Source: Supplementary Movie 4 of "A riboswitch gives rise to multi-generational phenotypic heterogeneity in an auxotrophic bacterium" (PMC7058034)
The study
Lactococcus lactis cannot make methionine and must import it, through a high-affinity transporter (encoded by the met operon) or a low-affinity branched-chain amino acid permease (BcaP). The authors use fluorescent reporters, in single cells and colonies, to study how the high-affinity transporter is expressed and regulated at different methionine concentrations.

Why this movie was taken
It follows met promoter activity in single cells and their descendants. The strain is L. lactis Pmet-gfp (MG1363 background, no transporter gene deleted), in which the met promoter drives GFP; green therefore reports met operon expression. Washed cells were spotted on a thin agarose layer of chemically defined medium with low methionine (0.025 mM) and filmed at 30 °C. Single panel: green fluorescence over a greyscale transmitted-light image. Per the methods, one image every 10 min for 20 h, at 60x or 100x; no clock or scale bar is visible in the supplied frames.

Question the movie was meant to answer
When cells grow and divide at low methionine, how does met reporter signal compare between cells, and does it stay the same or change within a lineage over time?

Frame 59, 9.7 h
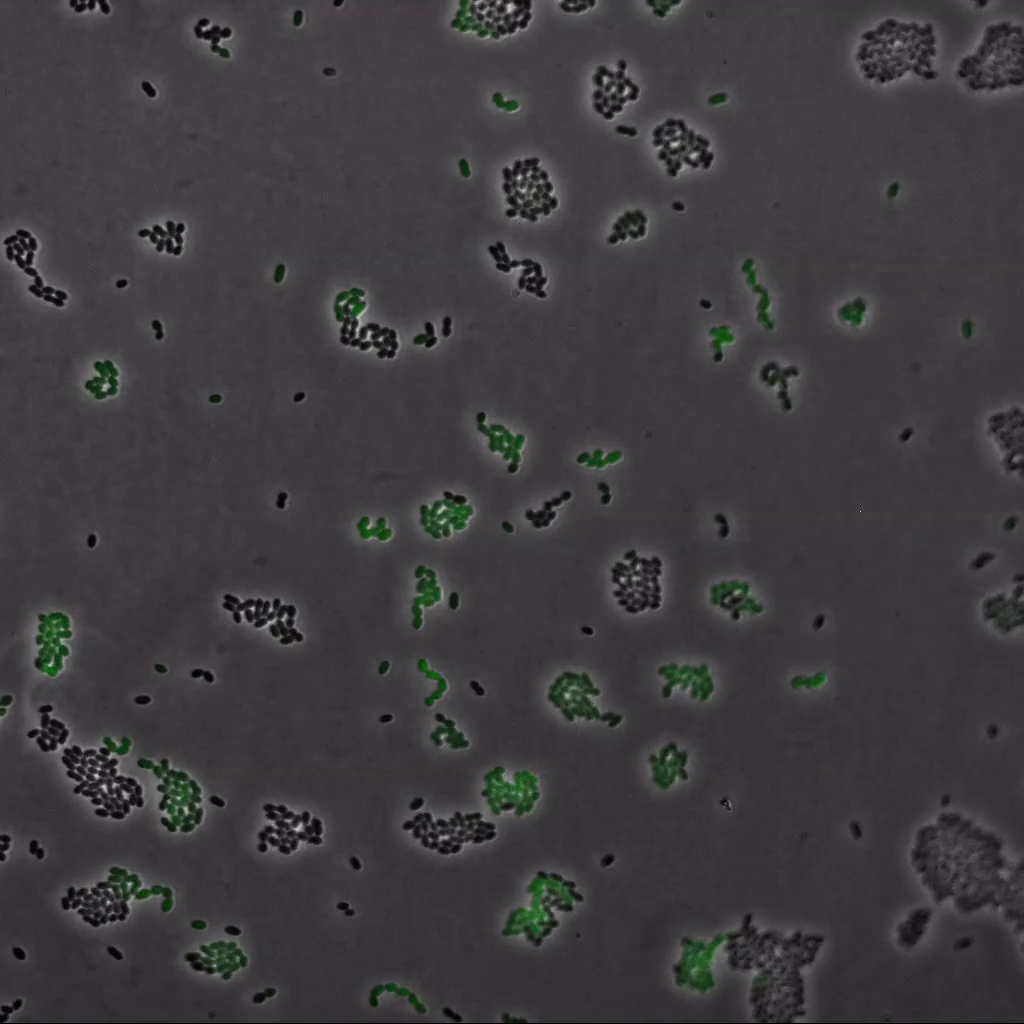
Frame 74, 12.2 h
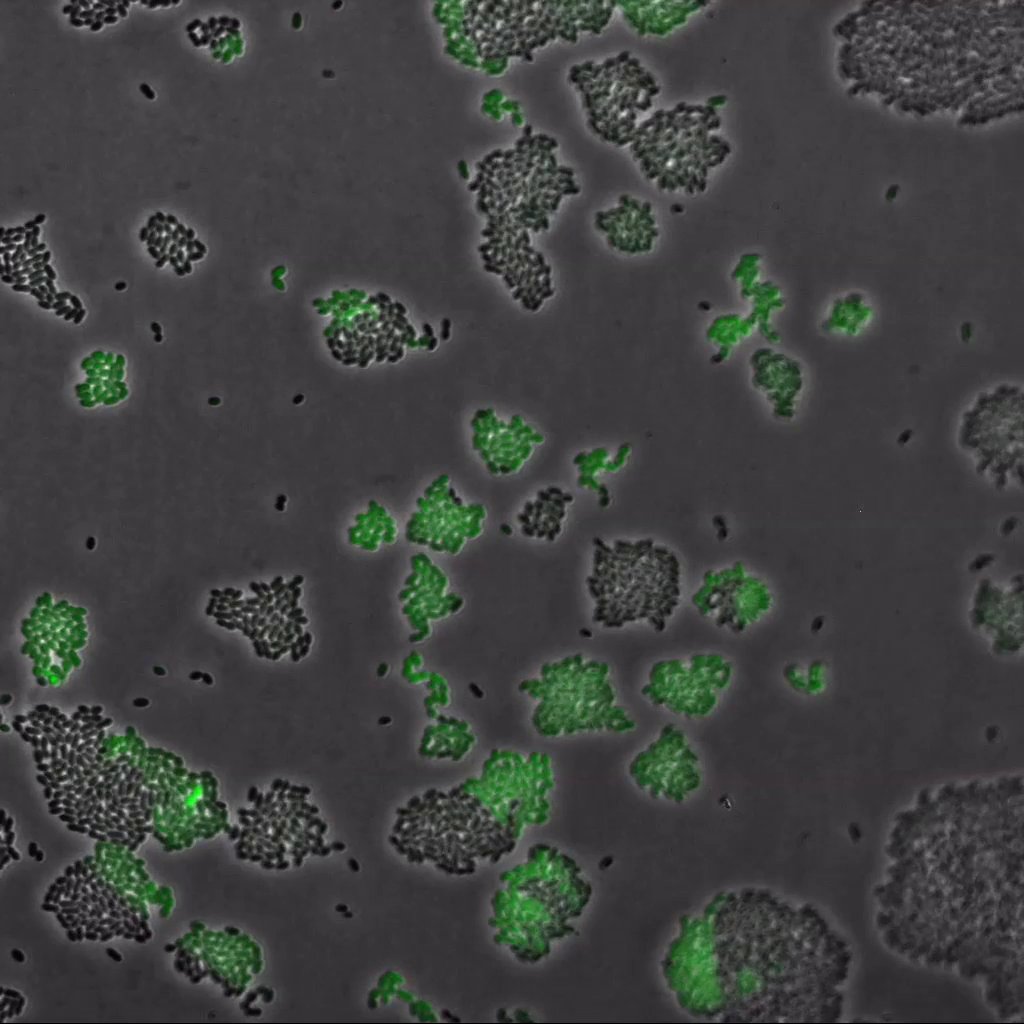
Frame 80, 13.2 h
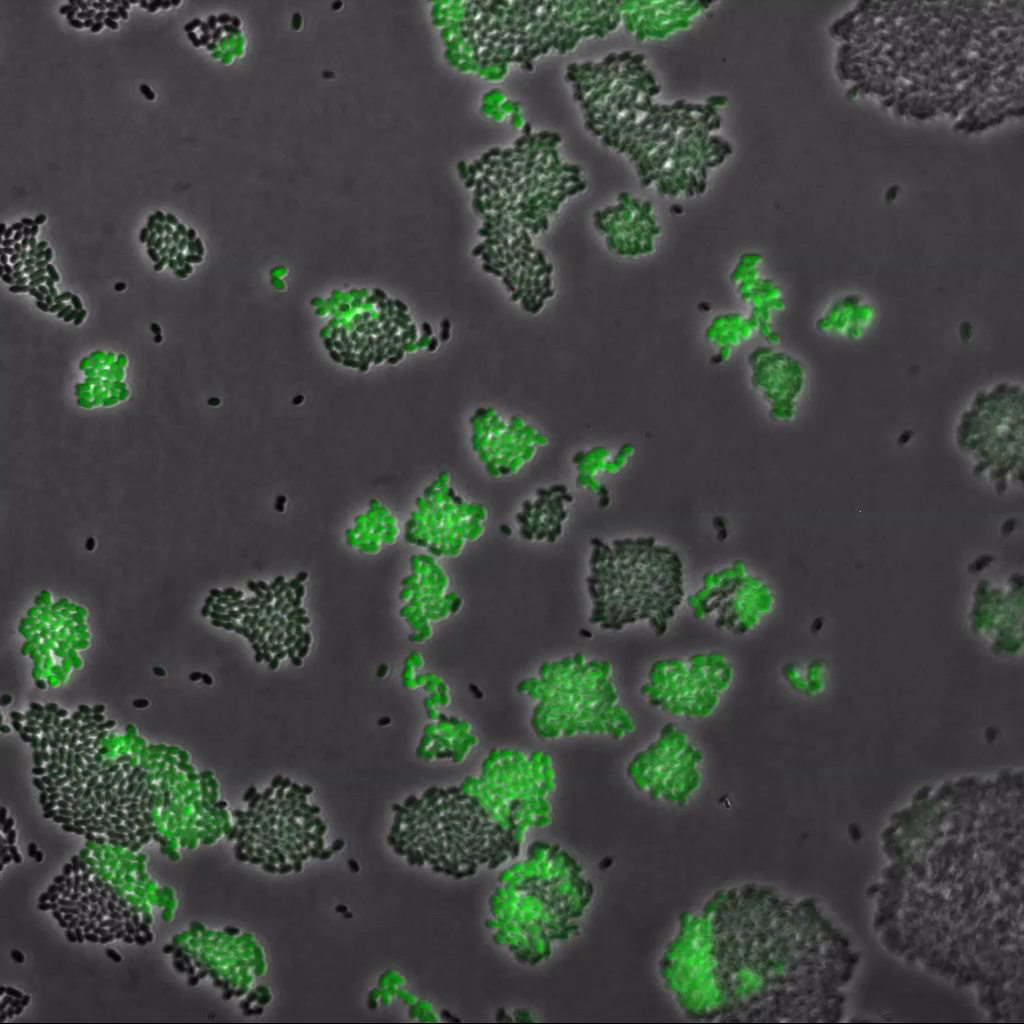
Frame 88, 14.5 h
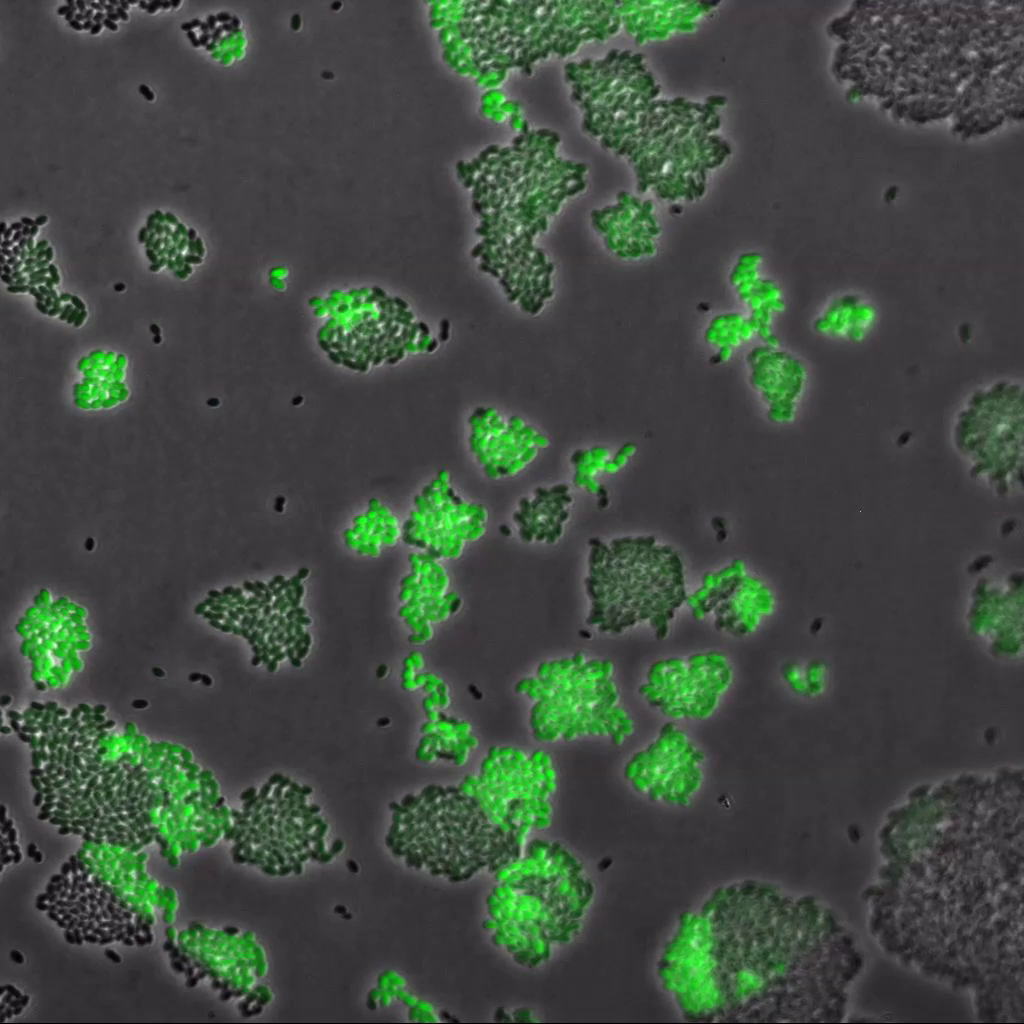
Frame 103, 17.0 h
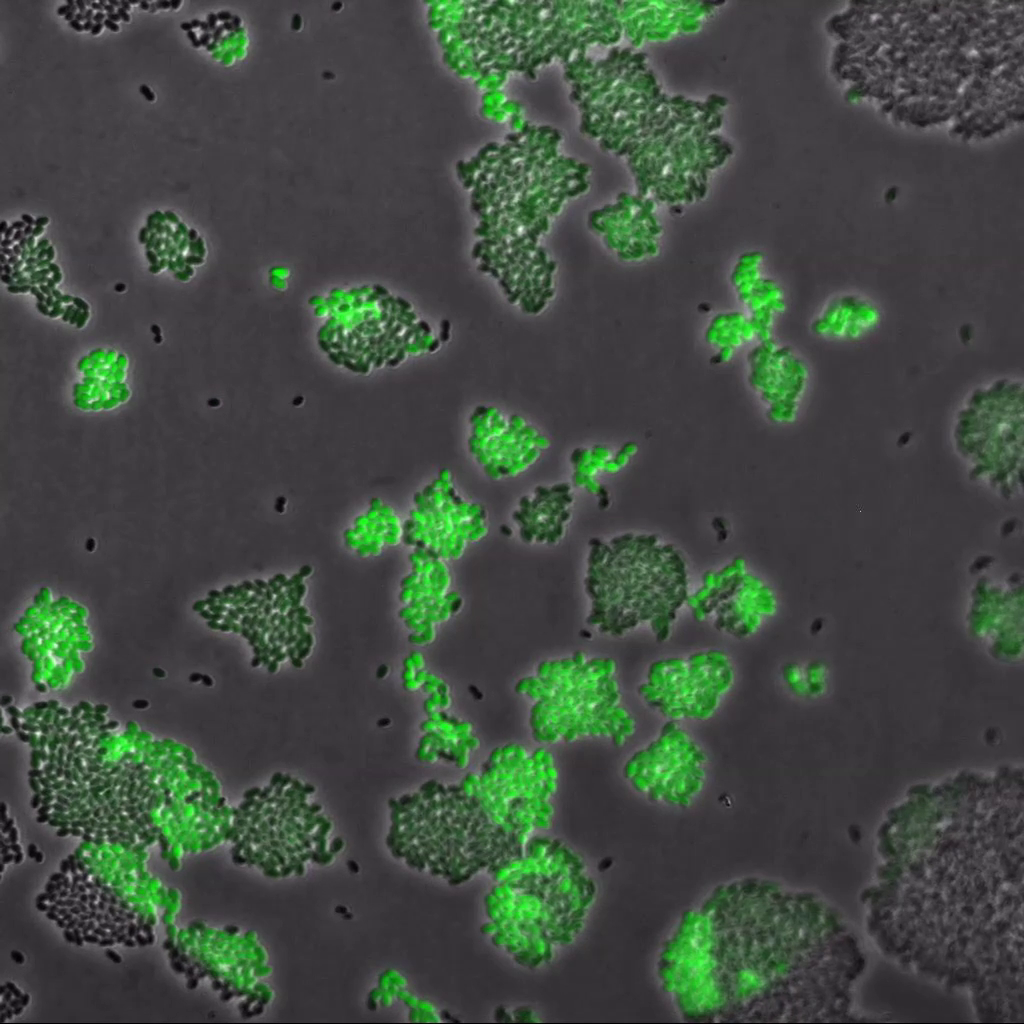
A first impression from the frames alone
Two layers of met control: a heritable on/off difference plus a later, graded rise in many dark lineages. During growth, lineages mostly keep their founder's state. From about 11.8 h many dark colonies, including isolated ones, gain a weak and widespread signal without reaching the level of fluorescent lineages, which also rise. A simple two-state switch would predict sparse bright cells, not a broad faint shift. Established knowledge: T-box leaders in Gram-positive bacteria respond to uncharged tRNA inside each cell. Inference: a starvation-sensing layer could scale output in every responsive cell, while a second inherited variable sets its range.

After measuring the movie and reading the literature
Dim bacteria brighten in step with bright ones
In one filmed field of bacteria on scarce methionine, nine of nine dark colonies measured began to glow just as growth slowed, together with six of six bright ones but without catching up; the cause was not tested, and the paper already reports weak expression in such dim cells.

What is missing comes first. No constitutive reporter, GFP-free strain or T-box/CmhR mutant was filmed under these conditions, so the cause is untested; the timing is seen in one field.

Lactococcus lactis keeps two inherited states of its methionine transporter, dim and bright. The first reader saw dim colonies gain a faint, widespread green late in Movie 4 and proposed a second, graded layer of control.

The rise is real. Nine of nine dark disks went from about 0 display units at 11.3 h to 26-43 at 16 h; six of six bright ones went from 15-30 to 110-150. The dark peak shifts as a whole, near and far from bright cells, and 24 of 26 small static objects do not gain. It starts as growth slows: growth rate halves between frames 66 and 72 and green takes off at frames 69-71. One trap: fluorescence is cut off on a circle, so the grey corner colonies say nothing about regulation.

What drives it? Stopped dilution alone falls short: estimated production in bright cells rises about threefold even with 20 hidden units assumed. Increased met output as methionine runs short is the best reading, at about even odds. Two measurements go against it. In Movie 7 (homocysteine added) the rise comes during growth, and green falls at arrest. In Movie 3 (1 mM) a weak rise also precedes arrest, in a minority of the biomass, before green falls. Growth slowdown is therefore not a general trigger, and oxygen or pH effects are not excluded.

Is there a separate layer in dark cells? Open. In Movie 7, five dim and two mid-bright disks rise by similar factors (1.6-2.5x and 1.8-2.1x), as one shared multiplier would give. In Movie 4 dark cells look later and steeper than proportional: 6.2 units predicted at frame 69, 0.3 seen. Compression or clipping of weak green could produce that. Movie 2 is the same recording and adds nothing.

The paper already reports that GFP- cells weakly express the operon at low methionine, graded with concentration, and ascribes this to CmhR, with the T-box making the bright state. The reader's assignment of the graded layer to uncharged tRNA differs from theirs and is untested. What is left as new is the time course: a synchronous late rise in both classes, against the statement that cells proliferate 'without changing fluorescence levels'. My searches found no such time course. It is a kinetic detail of a known graded response.

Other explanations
These overlap with the best explanation and with each other; the figures do not sum to 100%.
1. An always-present dim signal rising in proportion to the bright one, through a display floor (about 45%). It removes the need for a separate late layer in dark cells. For: in Movie 7 dim and mid-bright disks rise by similar factors. Against: strict proportion in Movie 4 needs a floor of 18.6 units, while the shared fade implies 0.9 (95% -1.7 to 3.9) and predicts 6.2 units in dark cells at frame 69 against 0.3 seen. That test assumes equal fade, a linear display and no codec loss of weak colour; the earlier colony-level version gave scattered offsets, -14.6 to 0.6.
2. Stopped dilution plus maturation of existing GFP as sole cause (about 20%). For: timing in Movie 4. Against: production estimate; fall at arrest in Movie 3.
3. Oxygen or pH changing GFP brightness in a sealed chamber (about 15%). For: field-wide synchrony, sealed frame. Against: Movies 3 and 7 fall at arrest; not excluded, because density and medium differ.
4. Autofluorescence (about 4%). Against: little green in dark biomass in Movie 3, on another display scale. No GFP-free movie.
5. Glare or overlap (under 2%): background and distance tests.

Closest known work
PMC7058034 (source, opened) is nearest: same strain and two classes, weak graded expression in GFP- cells, CmhR plus T-box layers. Left as new: the time course in Movie 4, a synchronous rise at growth slowdown in both classes.
PMC7375092 (same group, L. lactis sulfur amino acid biosensors; opened by keyword): same microscope protocol, cysteine-promoter and growth-based methionine sensors; passages read show no met-promoter rise in dark lineages.
Only titles and abstract openings seen, not opened: PMC3771891 (S. aureus met T-box with CodY/stringent control; no lineages in the abstract), PMC5951919 and PMC6197855 (T-box tRNA binding, in vitro), PMC8632087 (transcription in growth arrest, review).

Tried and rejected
Glare: rejected. Field-wide gain or lamp change: rejected, background and 24 of 26 static objects flat. A few bright cells lifting the mean: rejected, 93-98% of dark pixels gain. Movie 2 as replicate: rejected, identical. Area tracking of colonies merged and jumped; replaced by fixed disks, which do not follow drifting cells, so fold changes, above all in Movie 7, are approximate. Movie 7 has green background flashes at sampled frames 154 and 172; only frames up to 80 used. Non-response of corner colonies: rejected as biology, illumination edge. Growth slowdown as the general trigger: not supported, since the rises in Movies 3 and 7 come before arrest.

